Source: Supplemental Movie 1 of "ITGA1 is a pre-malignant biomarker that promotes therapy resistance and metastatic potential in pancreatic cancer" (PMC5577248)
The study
The authors ask what ITGA1, a collagen-binding cell-surface receptor subunit, does in human pancreatic ductal adenocarcinoma cell lines. They deplete it with shRNA delivered by lentivirus and compare the cells with scramble-shRNA controls in assays of viability, attachment, spreading, migration and metastasis.

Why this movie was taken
It is one of three movies from the single-cell migration assay. PANC1 cells carrying an shRNA construct were plated sparsely on a plate coated with collagen (3 µg/mL), left overnight, then imaged for 24 h in HEPES-buffered medium on a Leica microscope; cell velocity and displacement were measured in Fiji. By file order this is probably the scramble-shRNA control, with the other two movies being ITGA1-knockdown lines, but no caption or label confirms it. Single grey-scale panel that looks like phase contrast; no fluorescent marker. There are 144 frames, so about 10 min per frame if they span the whole 24 h. No clock or scale bar is visible.

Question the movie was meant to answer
How do individual PANC1 cells move on collagen over a day, as a basis for comparing cells with and without ITGA1 depletion?

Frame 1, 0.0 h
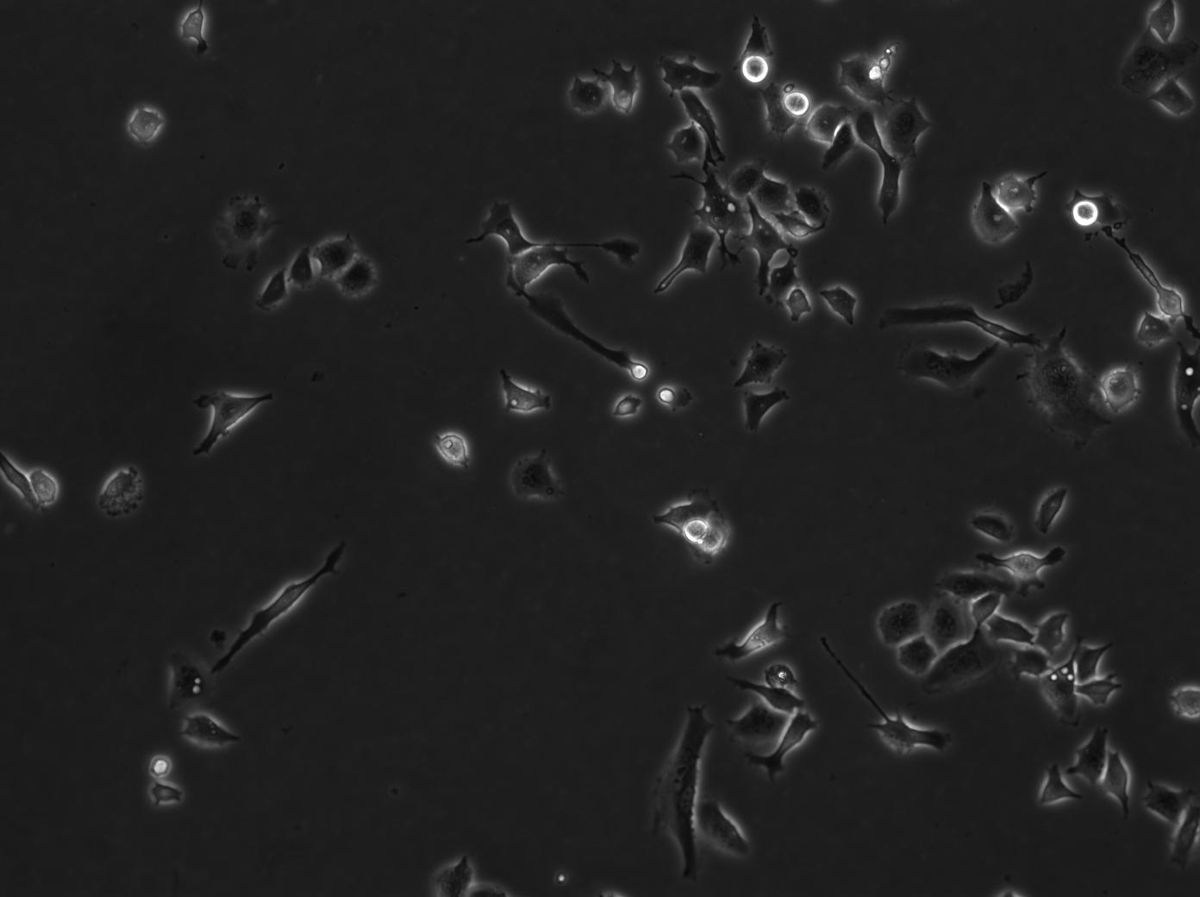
These are PANC1 cells, a human pancreatic ductal carcinoma line with partly mesenchymal character, on a thin collagen coat. Such cells are known to crawl by pushing the front membrane out with actin polymerisation, gripping collagen through integrins and pulling the rear forward with myosin contraction. ITGA1 pairs with the β1 subunit to form one of the collagen receptors, linking matrix to actin and signalling through kinases such as FAK. Its loss could weaken grip, spreading or traction, although α2β1 might compensate. The experiment asks how fast and how far cells travel; this is probably the scramble control, but that is unconfirmed.

After a night on collagen, most cells have attached and spread, and many look polarised. Some are spindles, others have broad fronts or several protrusions, and a few trail long thin processes that look like rears not yet released. A few very large, flat cells with ragged margins may be polyploid. A minority are round and phase-bright, meaning thick and weakly spread: they could be mitotic, loosely attached or dying, and only time will tell. Many cells sit in loose groups, where neighbours may restrict movement, while isolated ones have open collagen around them. Shape suggests migration, but one frame cannot show direction or speed.

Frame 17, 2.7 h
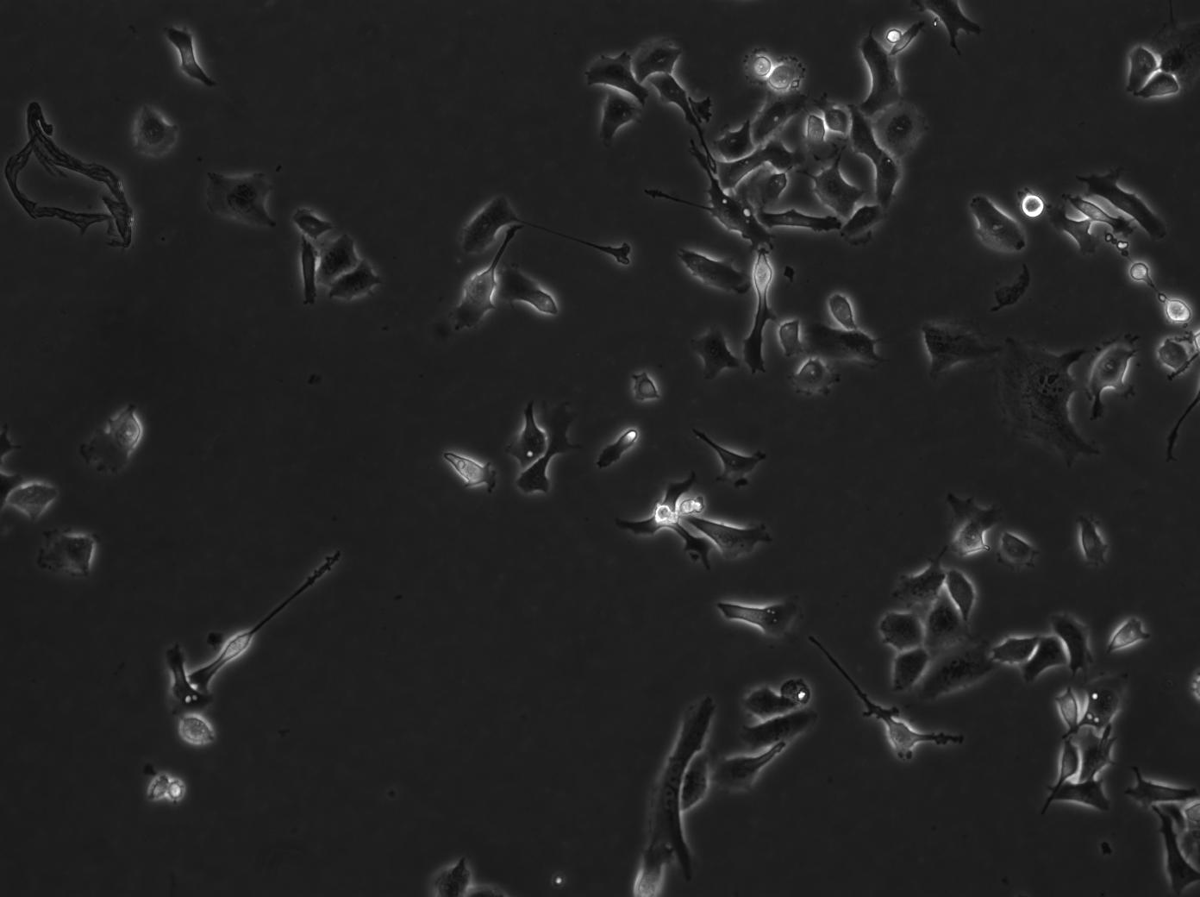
The cells are crawling, but unevenly, and some of the slowest are limited by how they let go of the collagen. An isolated triangular cell on the open left side travels more than its own length, while the huge flat cell stays nearly in place. The long spindle on that side shifts its body toward one end as its opposite tip hardly moves, drawing the process between them thin. A neighbour of the central group keeps a footed process anchored in the same way, whereas a long cell below it shortens strongly. This suggests contraction outpacing adhesion release in the tethered cells, though which integrin holds them cannot be seen.

Some of the round cells are now explained. One in the upper cluster becomes two by 0.8–1.0 h, and the pair flattens again by 2.7 h, as expected for mitosis. A ball at upper right divides far more violently: it pinches in two at 1.2 h, bursts into lobes by 1.3 h, and is two spread cells by 2.5–2.7 h, so a cell that looks shattered can be dividing. Another, below centre, shows a bar across it before becoming two bright bodies, probably another division. A few small cells round up and respread without dividing, so rounding alone does not identify mitosis.

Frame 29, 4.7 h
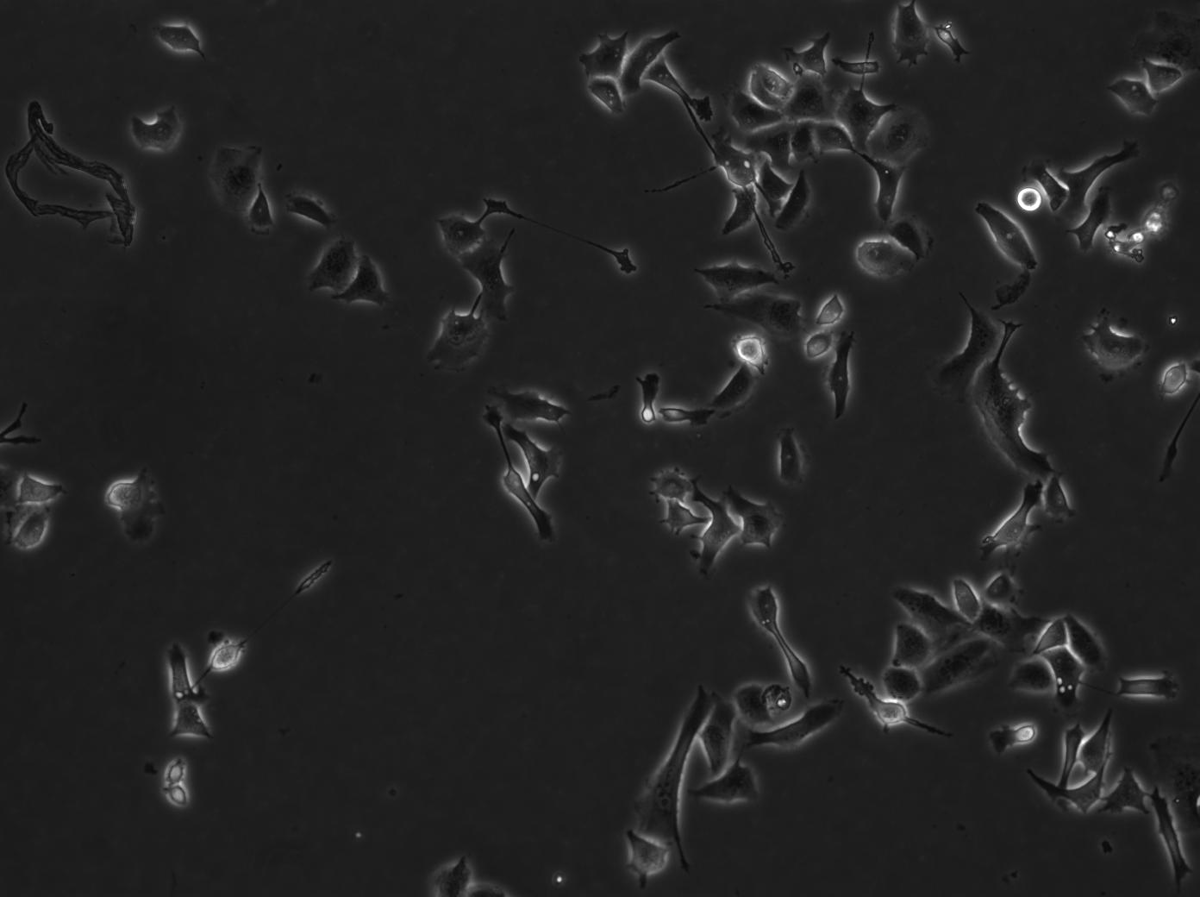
Rear release is now visible as the step that sets how far a cell gets. Above the lower-right cluster, one cell crawls away drawing out a long tail, then shortens abruptly between 4.4 and 4.7 h, as expected when myosin tension overcomes the last collagen grip. The left spindle is stuck at this stage: its tip holds its place while the process thins to a thread, perhaps leaving the tip cut off. The central footed process also stays anchored.

The huge flat cell no longer looks stationary: it polarises slowly, narrowing to a crescent as its scalloped right margin pulls in between remaining attachment points and its smooth opposite edge creeps forward, so retraction outpaces protrusion.

One spindle below the upper cluster rounds up by 3.4 h and remains round, possibly in mitosis. At upper right, a round cell that has drifted along its own process breaks into several bright bodies after 4.4 h. Apoptosis is possible, but its neighbour burst in much the same way at 1.3 h and was two spread cells by 2.7 h, so a turbulent division fits about as well.

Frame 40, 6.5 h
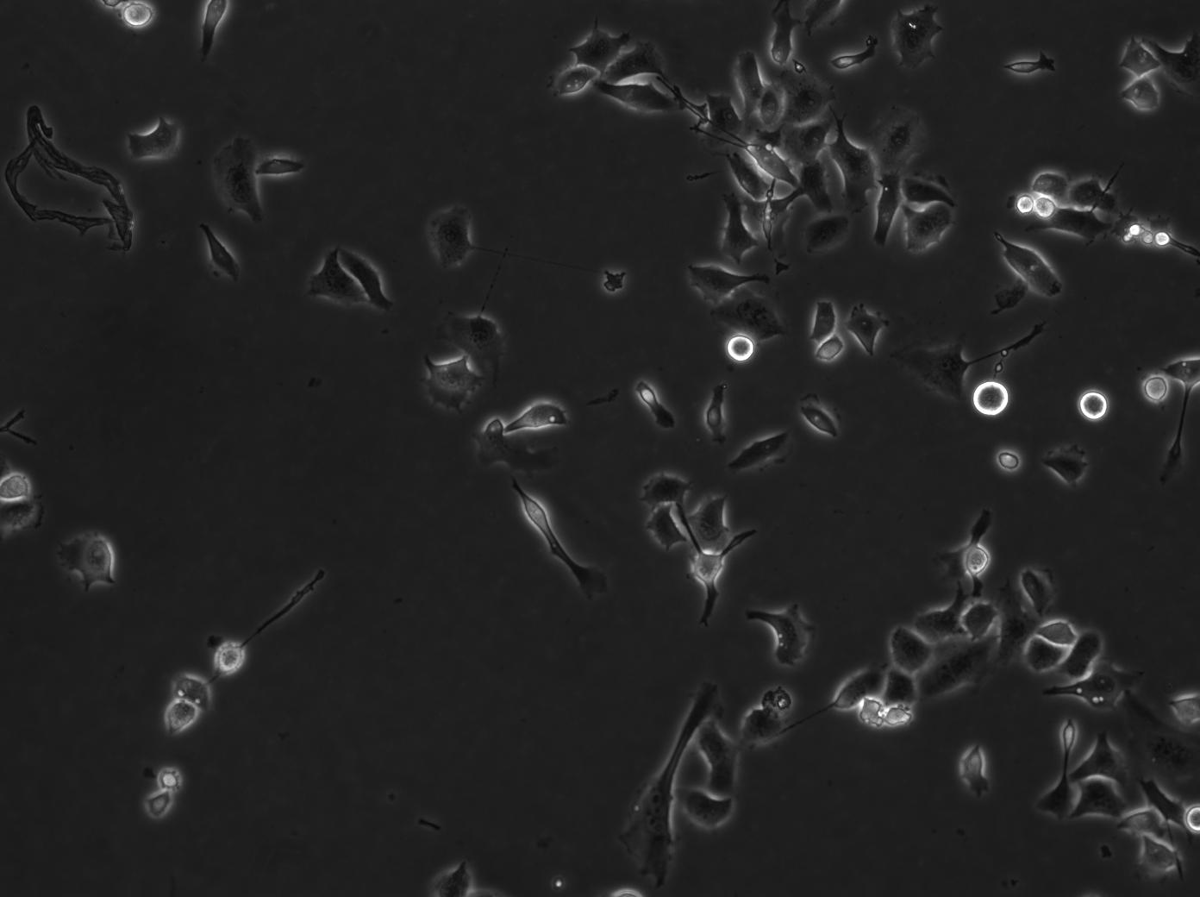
Rounding now interrupts migration in several cells. The huge flat cell draws in both ends between 5.4 and 5.9 h and becomes a phase-bright ball on retraction fibres; its lower process breaks off as a small round fragment. Its earlier narrowing, which I read as slow polarisation, now looks more like the start of this retraction. Mitotic entry, with focal adhesions dismantled and the cortex stiffened by myosin, is the likely cause, though it has not divided. A spread neighbour rounds between 5.9 and 6.2 h.

Two other cells divide. At upper right, a ball that has been round since about 1.5 h pinches at 4.9 h, bursts into lobes at 5.0–5.4 h and gathers into two smooth bodies by 6.0 h, a long mitosis with a turbulent exit. By the lower-right cluster, a cell rounded by 5.4 h becomes two blebbing bodies by 6.5 h. The drifting cell that broke up nearby is still a string of lobes. The spindle that rounded at 3.4 h remains undivided after three hours, so delayed mitosis or detachment is possible.

The central foot has shrunk to a star-shaped remnant on a barely visible thread, probably being abandoned. The left spindle's tip instead lengthens back toward its body, weakening my prediction of severing.

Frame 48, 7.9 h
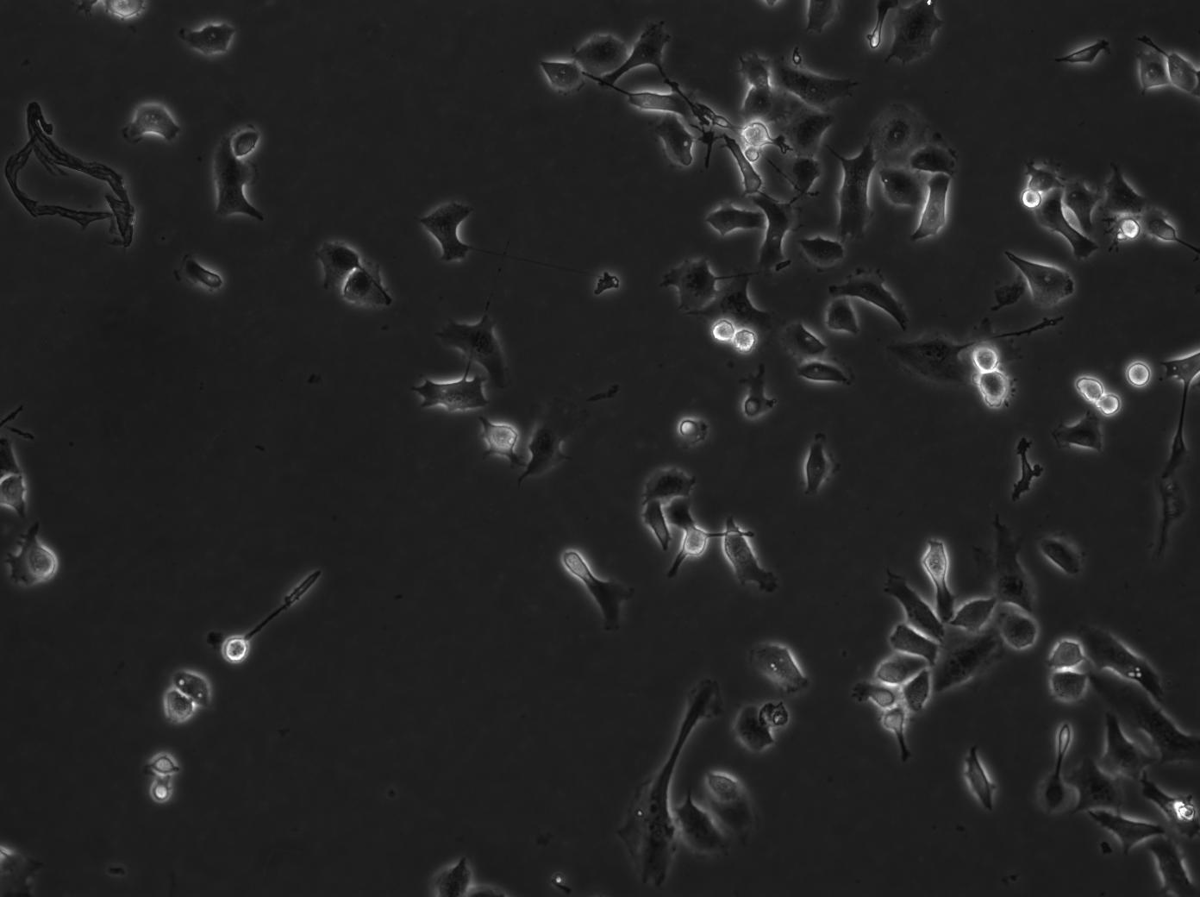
Mitosis now explains the persistent balls: all three below and to the right of the upper cluster divide within an hour. The spindle that rounded at 3.4 h elongates at 7.0 h and is two bodies by 7.2 h, so it was probably delayed in mitosis rather than detaching; the pair then blebs at 7.4–7.6 h and is smooth again by 7.7 h. The former huge flat cell blebs violently at 7.2–7.4 h, then settles into two smoother bodies by 7.9 h. Blebbing that starts with the furrow and subsides fits cytokinesis, with cortical pressure venting as the contractile ring tightens, better than apoptosis. The third ball splits by 7.7 h. The blebbing pair at the lower-right cluster is already flattening.

The small round fragment respreads into a thin, branched body, suggesting a piece of cytoplasm, possibly without a nucleus, that keeps working actin and adhesion.

Among the crawlers, the long central spindle pulls in its rear abruptly between 7.4 and 7.7 h while its broad front holds. The far-left spindle stays tethered and its body compact, and the star-shaped remnant is still threaded to its cell.

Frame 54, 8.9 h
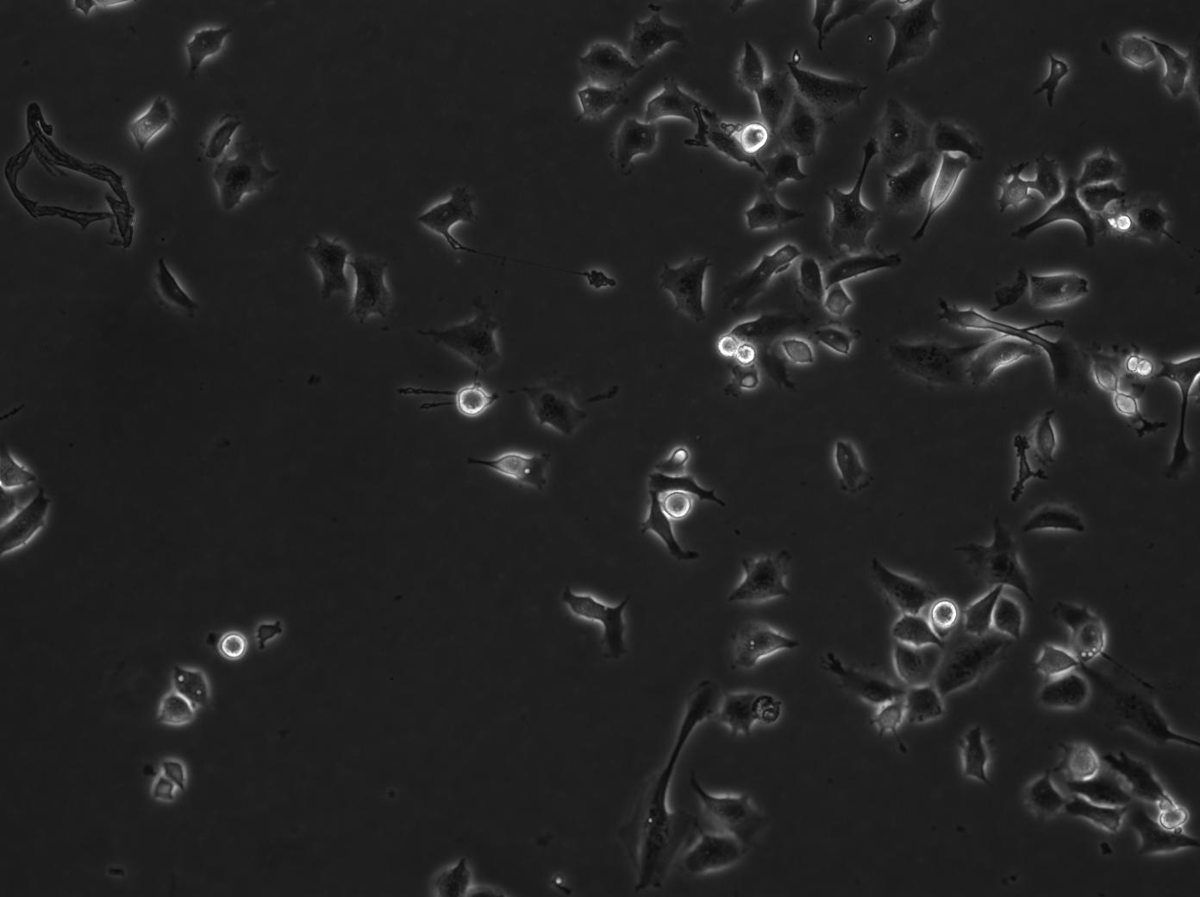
Daughter cells are regaining their grip on collagen, at very different rates. The two products of the former huge flat cell lose their round shape by 8.2–8.4 h. By 8.9 h one is a long spindle crossing an older process and the other lies flat beside its neighbour, as expected when cortical tension falls and integrin adhesions re-form after cytokinesis. The third ball's daughters are also spreading. The pair from the long-delayed division, however, is still round almost two hours after splitting, so that division may have left them slow to re-adhere or damaged.

The left spindle's distal anchor gives way between 8.1 and 8.4 h. Its tip recoils all the way to the round body as a small bright knob, then puts out a short foot beside it, with a thin link between the two still visible at 8.7 h. The cell therefore seems to have retrieved its rear rather than lost it, which argues further against severing. The star-shaped remnant is still threaded.

Three other cells round up by 8.9 h, one leaving two straight processes behind. Mitotic entry is likely, but none has divided yet.

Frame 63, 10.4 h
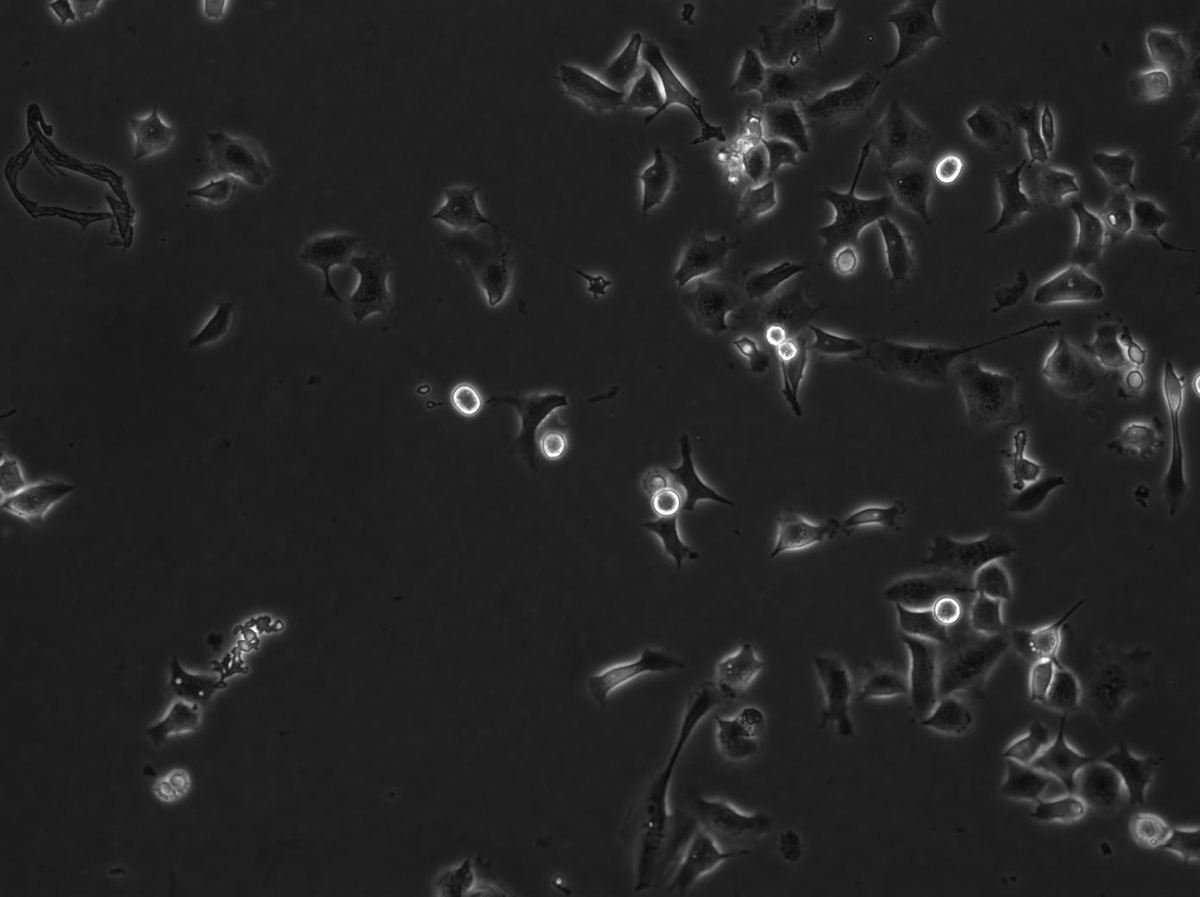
Rounded cells have started to break out in blebs. The left spindle draws its recoiled foot into its round body by 9.9 h, completing a rear retraction that took most of the night's recording so far, then elongates at 10.1 h and by 10.4 h is a string of bright lobes. A round cell in the upper cluster also fragments between 10.1 and 10.4 h. Both could be apoptosis, but the huge flat cell blebbed this way before dividing, and the elongation could be anaphase, so respreading will be the test.

The spindle-shaped daughter of the huge flat cell frees its rear from the older process between 9.7 and 10.1 h, rounding briefly and then flattening. Its sister is now broad and spread, so both have regained their grip.

More cells round up, one at upper right by 9.1 h and a crawler between 10.1 and 10.4 h. The earlier three remain undivided, and the long-delayed pair is still round three hours after splitting, which makes damage likelier.

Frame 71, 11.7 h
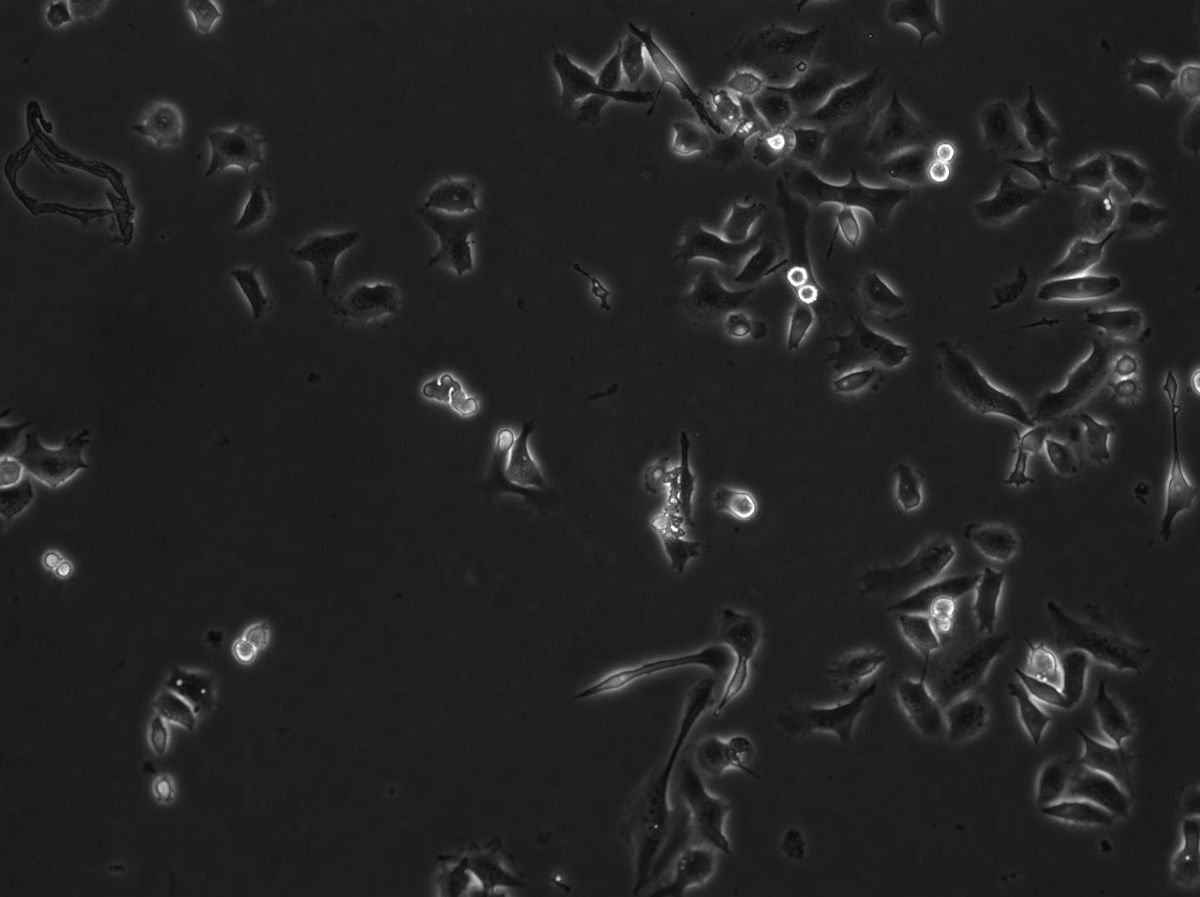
Most of the violent blebbing now looks like turbulent cytokinesis rather than death. The left spindle's string of lobes gathers by 10.9–11.1 h into two smoother bodies, as the huge flat cell did, so my apoptosis reading is weakened there. The ball left of centre pinches in two by 10.6 h, blebs heavily, then settles into lobed bodies, and the one in the lower-right cluster goes from blebs to a pair. The upper-right ball splits cleanly by 10.6 h. Cortical myosin pressure probably exceeds what the membrane–cortex link can hold in some dividing cells. The upper-cluster cell remains partly fragmented, and the central ball breaks into lobes between 11.2 and 11.6 h, so both are undecided.

The long-delayed pair is still round after more than four hours, shifting with a neighbour, which further suggests failed re-adhesion.

Among crawlers, the long cell right of centre draws away and leaves its rear process on the collagen, suggesting that this tail tore before its adhesions released. The star-shaped remnant stretches along its thread, so it is still contractile or being pulled.

